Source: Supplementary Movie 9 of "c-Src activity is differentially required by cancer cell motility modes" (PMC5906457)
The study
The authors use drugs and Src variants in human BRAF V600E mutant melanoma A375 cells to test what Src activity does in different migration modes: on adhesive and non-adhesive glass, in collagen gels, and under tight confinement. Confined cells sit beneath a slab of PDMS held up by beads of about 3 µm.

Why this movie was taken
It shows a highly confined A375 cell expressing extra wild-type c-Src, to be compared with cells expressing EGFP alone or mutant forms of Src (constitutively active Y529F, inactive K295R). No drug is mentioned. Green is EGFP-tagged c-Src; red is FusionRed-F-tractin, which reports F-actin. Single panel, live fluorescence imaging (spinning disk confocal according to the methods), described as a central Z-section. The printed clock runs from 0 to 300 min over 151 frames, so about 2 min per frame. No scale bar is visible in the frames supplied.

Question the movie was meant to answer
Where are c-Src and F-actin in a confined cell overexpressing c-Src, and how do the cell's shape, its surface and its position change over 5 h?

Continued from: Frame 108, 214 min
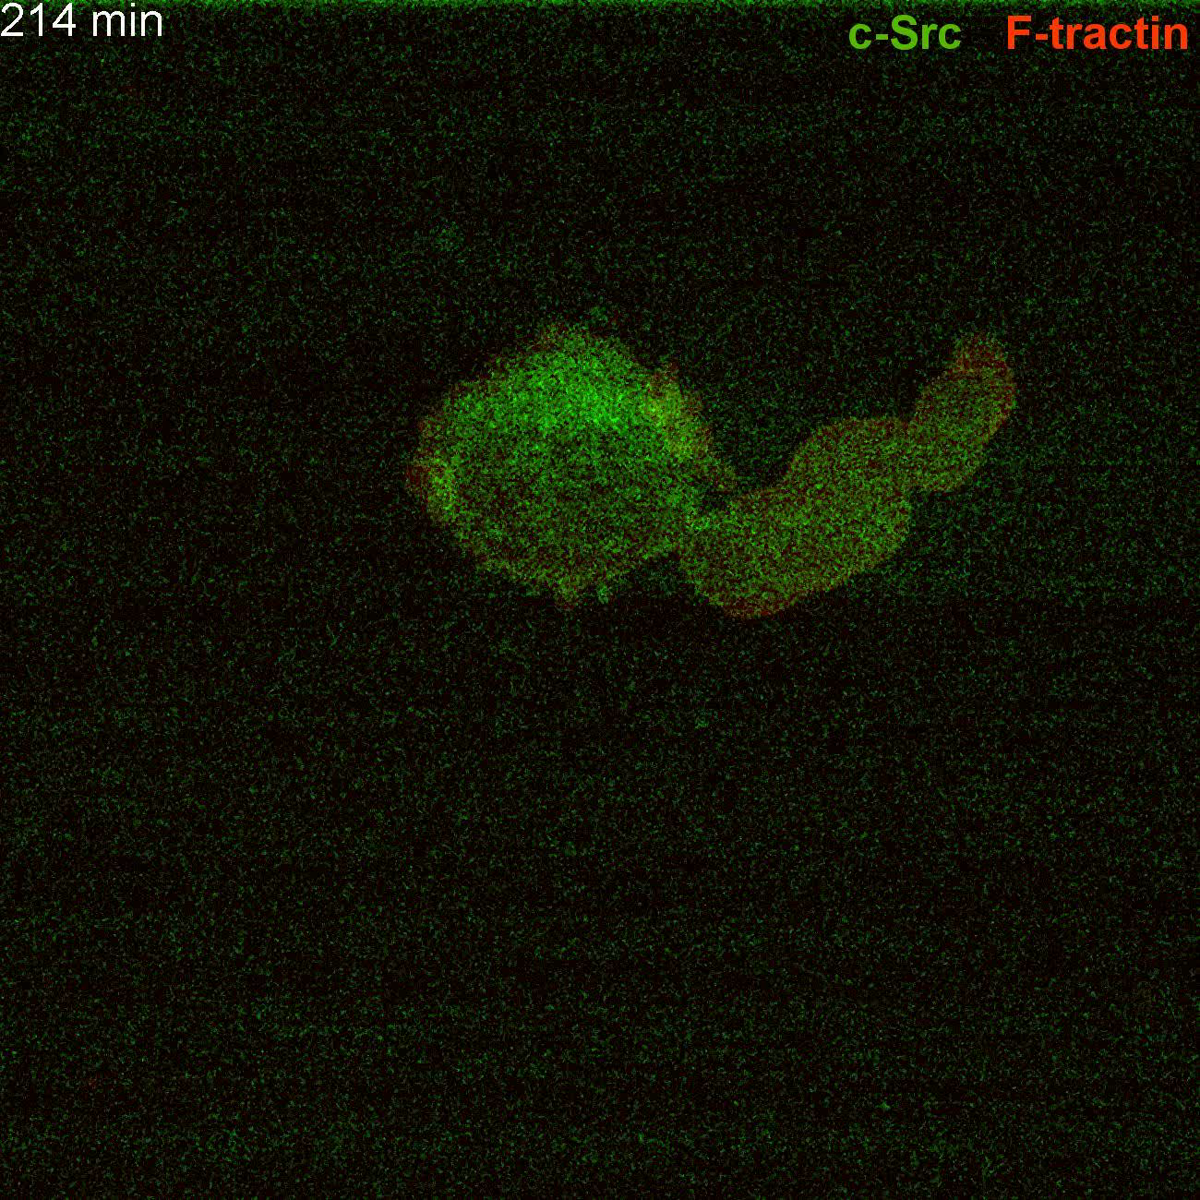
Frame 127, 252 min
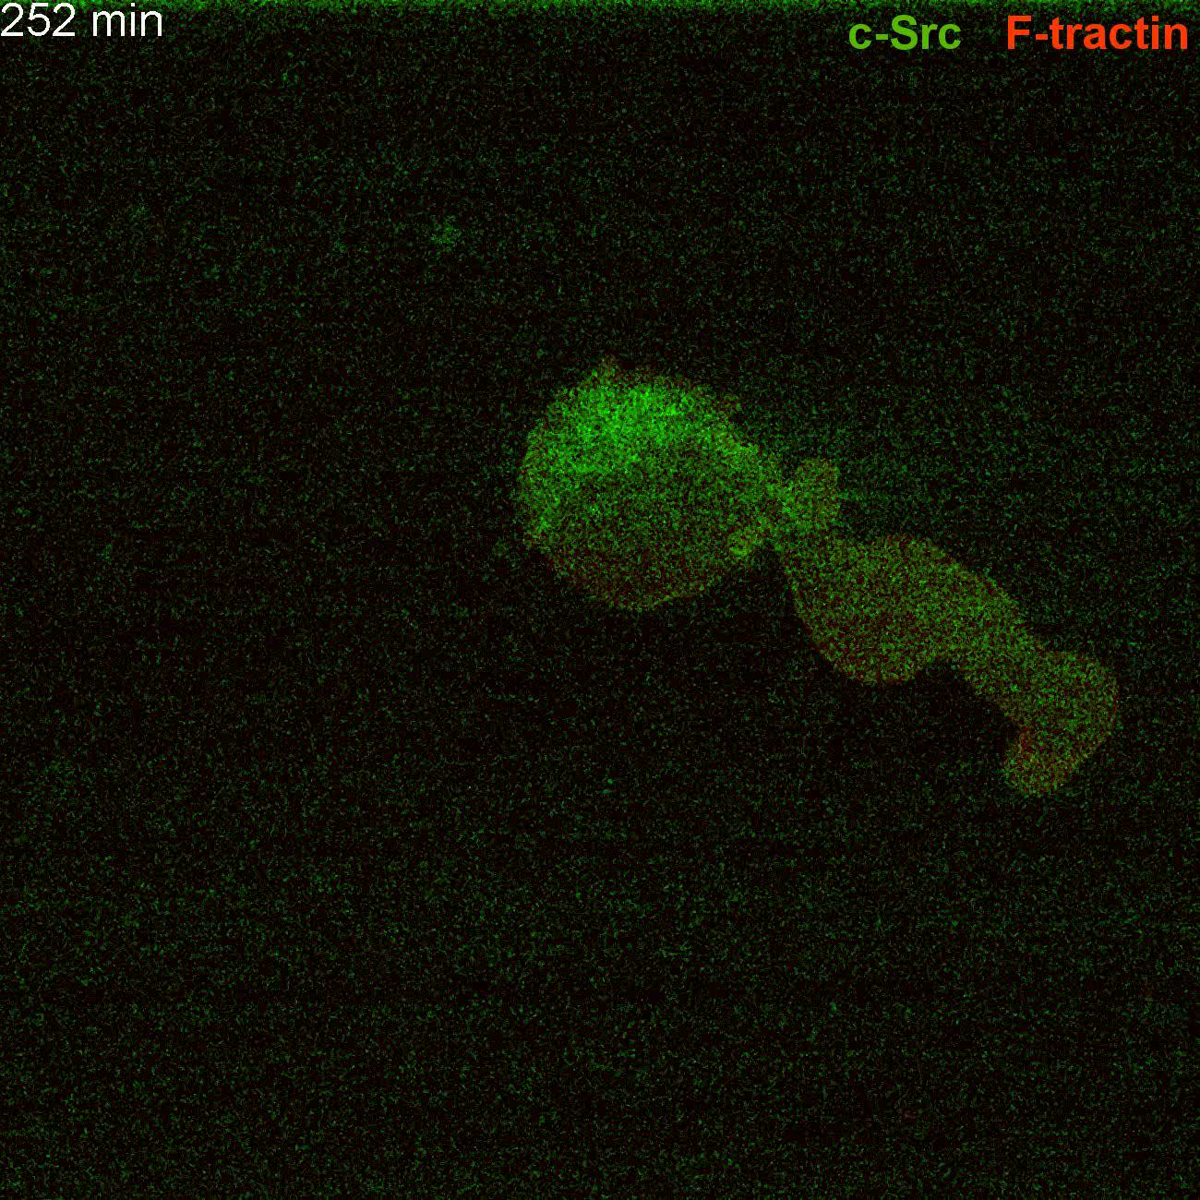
The cell now makes its clearest net move: the body follows the tube for about a third of its own width, and a fixed speck outside the cell argues against stage drift. It begins as rear withdrawal. Up to 240 min the edge opposite the tube draws in while the tube-side edge hardly advances, so the body shrinks; by 252 min both edges have moved. Outflow into the tube, which now covers about half the cell's projected area, probably reduces the body first, with contraction or slight tube anchorage then pulling it along.

The tube still alternates between long and slim (220, 240 min) and short and broad (226, 246 min), folds into a loop at 236 min, and swings away from the cap side. Its base is wide at 226 min but narrower by 252 min, when a small lobe sits beside the neck. In outline this is a leader bleb, large, necked and on a quiet body; its changing shape and direction and its slow travel separate it from the stable, fast kind.

Body blebs diminish, consistent with pressure relief. c-Src keeps its cap, overlaps F-actin near the neck, and remains weak along the tube, without clear enrichment at its tip.

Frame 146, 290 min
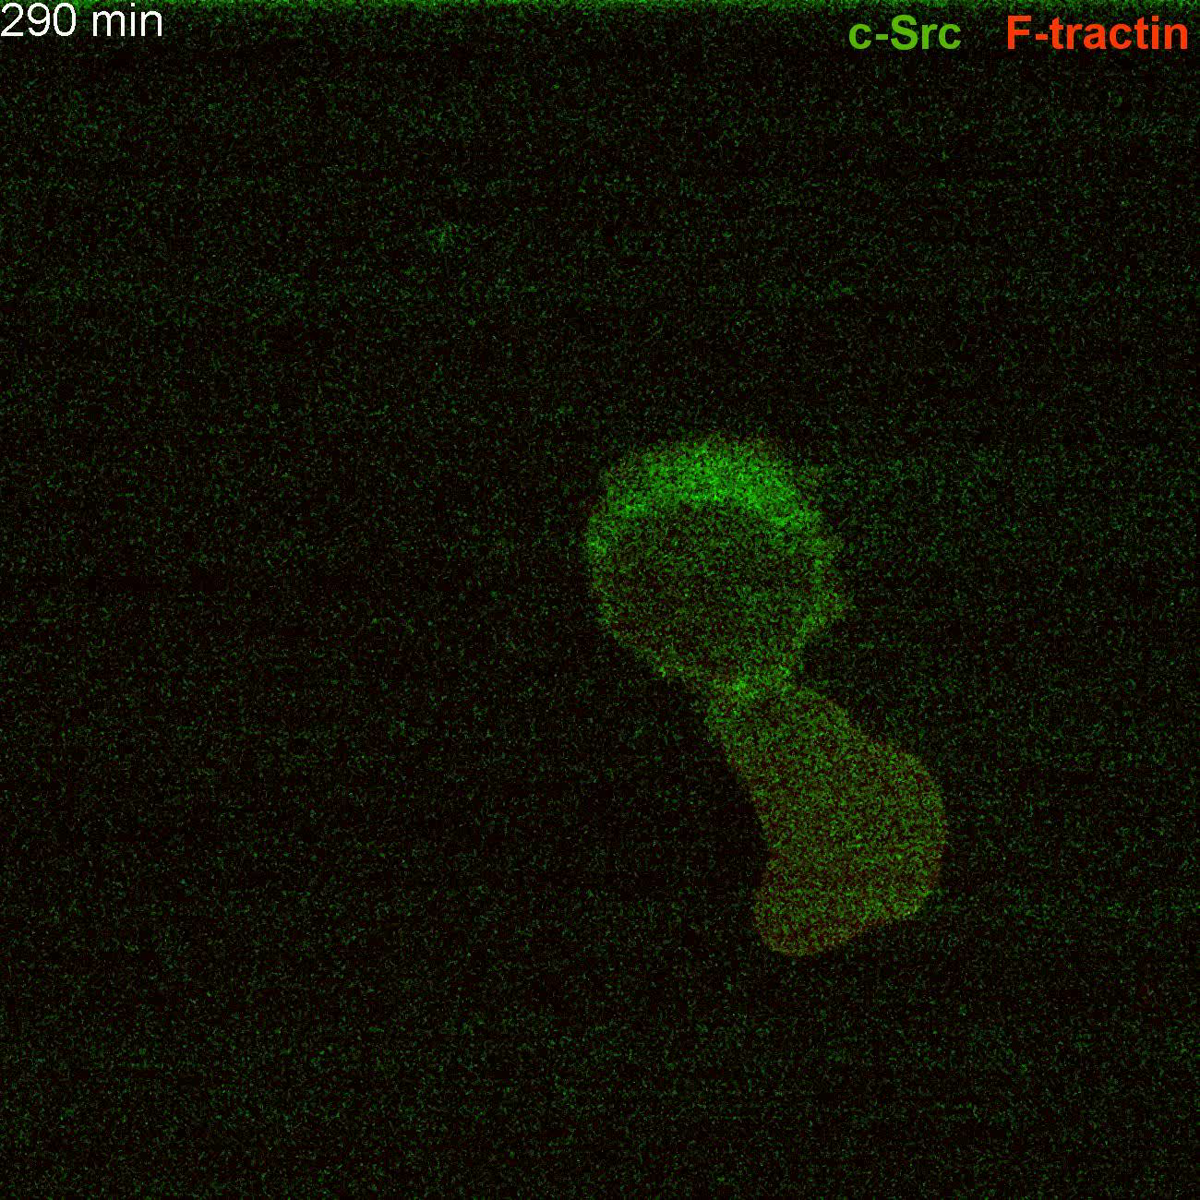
The cell keeps moving after its tube, by about two-fifths of a body width in 38 min, again without matching drift of the external speck. Advance is fastest up to 264 min and then slows. After 284 min the body moves almost directly toward the tube's new position. This tracking suggests that the tube guides the motion, through cytoplasmic outflow and perhaps slight anchorage.

The tube's base has also travelled round the body, until it lies nearly opposite the c-Src cap, which itself hardly turns. The swing is therefore more than a loose tube pivoting, as I had suggested; the cortex at the neck is probably remodelled. Side lobes appear there from 260 min, and at 280 min a new process extends beside the rounded-up main lobe; by 282 min the old lobe is a small side lobe and the newcomer is the tube. Part of the turn is thus apparently a handover to a neighbouring outlet. The tube otherwise alternates between broad (258, 278 min) and long, bent forms. The constricted base is what leader blebs have; this unsteadiness is not.

c-Src thus caps the rear, with a smaller accumulation at the neck and no tip enrichment. F-tractin is now too faint to judge cortex thickness.

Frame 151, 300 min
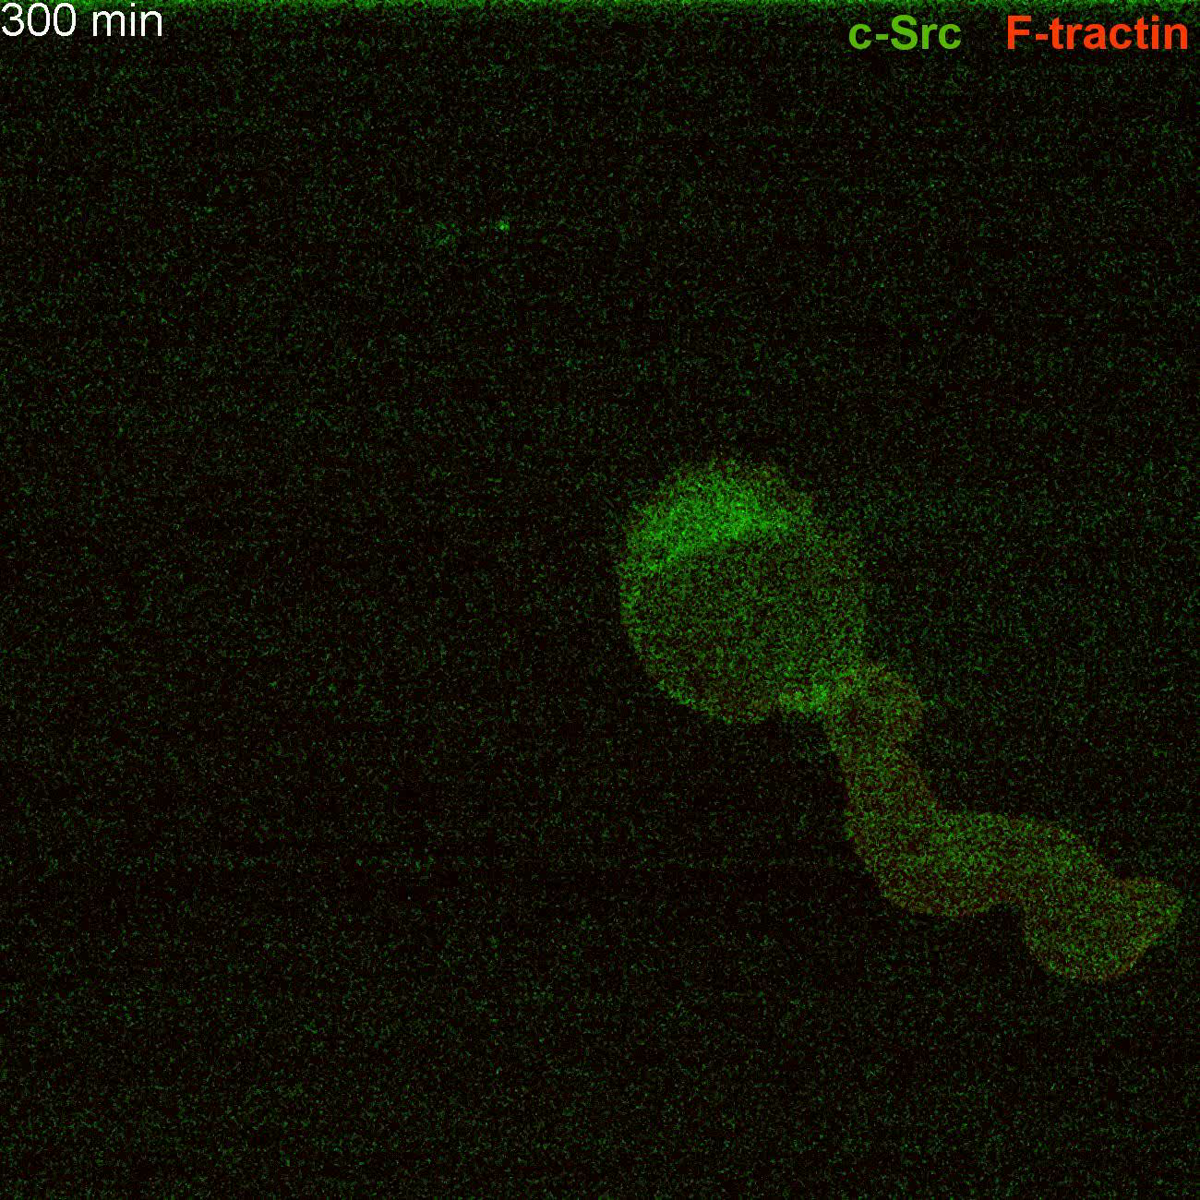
The cell ends the movie still trading cytoplasm along an unstable tube while its body slowly follows. Within 10 min the tube changes from one broad lobe to two lobes with a waist at 292 min. It is bent with a tapered tip at 294 and broad at 296, and by 300 min it is a long, kinked chain. Uneven cortical contraction probably moves these constrictions, while the base stays narrow.

The body advances about a sixth of its width toward the tube, with the external speck fixed, and its small blebs beside the neck smooth away, consistent with pressure relief. The c-Src cap and the neck rotate in the same sense by similar amounts, so here the whole body probably turns; no further neck remodelling is needed for this swing.

c-Src remains in its rear cap and at the neck, without visible tip enrichment. Over 5 h, this cell blebs vigorously and ends with one large, necked tube on a quiet body, the outline of a leader bleb. It never steadies that tube's shape or direction, and it moves slowly. Without other cells for comparison, that cannot be attributed to extra c-Src.

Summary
Squeezed under PDMS, this A375 cell behaves as a pressurised bag inside a contractile F-actin cortex. Cytoplasm balloons out as blebs, F-actin rebuilds around them, and contraction probably drives fluid back or into another outlet. From 0 to 28 min, several lobes compete. By 32 min one tube takes much of the outflow; it bends and folds (56 min), then empties by 64 min as a new outlet opens. Later outlets are often handed over to a neighbour (96-100, 114-118, 280-282 min). Rivals compete until one large tube dominates from about 202 min, reaching about half the cell's projected area by 240 min. As it fills, the body becomes smaller, rounder and smoother, consistent with volume transfer and pressure relief.

Travel is slow and changes direction. Intervals I called nearly stationary add up, by 176 min, to about one body width toward the c-Src cap. After about 214 min, the body follows the tube by nearly one of its now smaller widths in another direction, leaving the cap at the rear. Fixed specks argue against stage drift.

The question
The movie answers it partly. c-Src concentrates in a cap beside the nucleus throughout (0, 32, 56, 176, 300 min), with weaker signal in protrusions and no clear enrichment at their tips. F-actin rims the body and lobes, and is densest in folded tips, arcs and shrinking remnants (0, 32, 56 min); its late distribution is uncertain because F-tractin fades. The shape changes from a many-lobed body to a smooth, round one with a long tube (300 min). That late form, one large nucleus-free bleb on a thin neck, is the outline of a leader bleb (PMC4522647), but its shape and direction stay unsteady. Net displacement is roughly one body width in 5 h. In the study's EGFP-only movie, a cell with a narrow-necked bleb covers more than one body width in under half an hour. One cell of each kind cannot show that extra c-Src caused the difference.

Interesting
1. The late tube has a leader bleb's outline but gives little travel. A narrow neck is not the reason, since leader blebs normally have one (PMC4522647). Weak cortical flow, poor friction or repeated handover to new outlets could be; in the EGFP-only movie the nucleus also appears to enter the bleb, whereas here it stays in the body. All are guesses. Image actin flow and myosin II in the tube, label the nucleus, and compare many cells.

2. c-Src overlaps F-actin at shrunken lobes and tube remnants (0, 32, 64 min). Crowded membrane is likeliest, with vesicles or real recruitment possible; moderate confidence. Divide c-Src signal by that of a neutral membrane marker, add an endosome marker and Src activity sensor, and compare K295R.

3. At 138 min, the edge against the nucleus is smooth while blebs cluster beside cytoplasm. The nucleus may block fluid supply, or local cortex may be stronger. Confidence is very low, because a small lobe forms on that edge at 126-130 min and a large one at 144-148. Label the nucleus, map bleb frequency against its gap to the edge, and ablate cortex at both places.

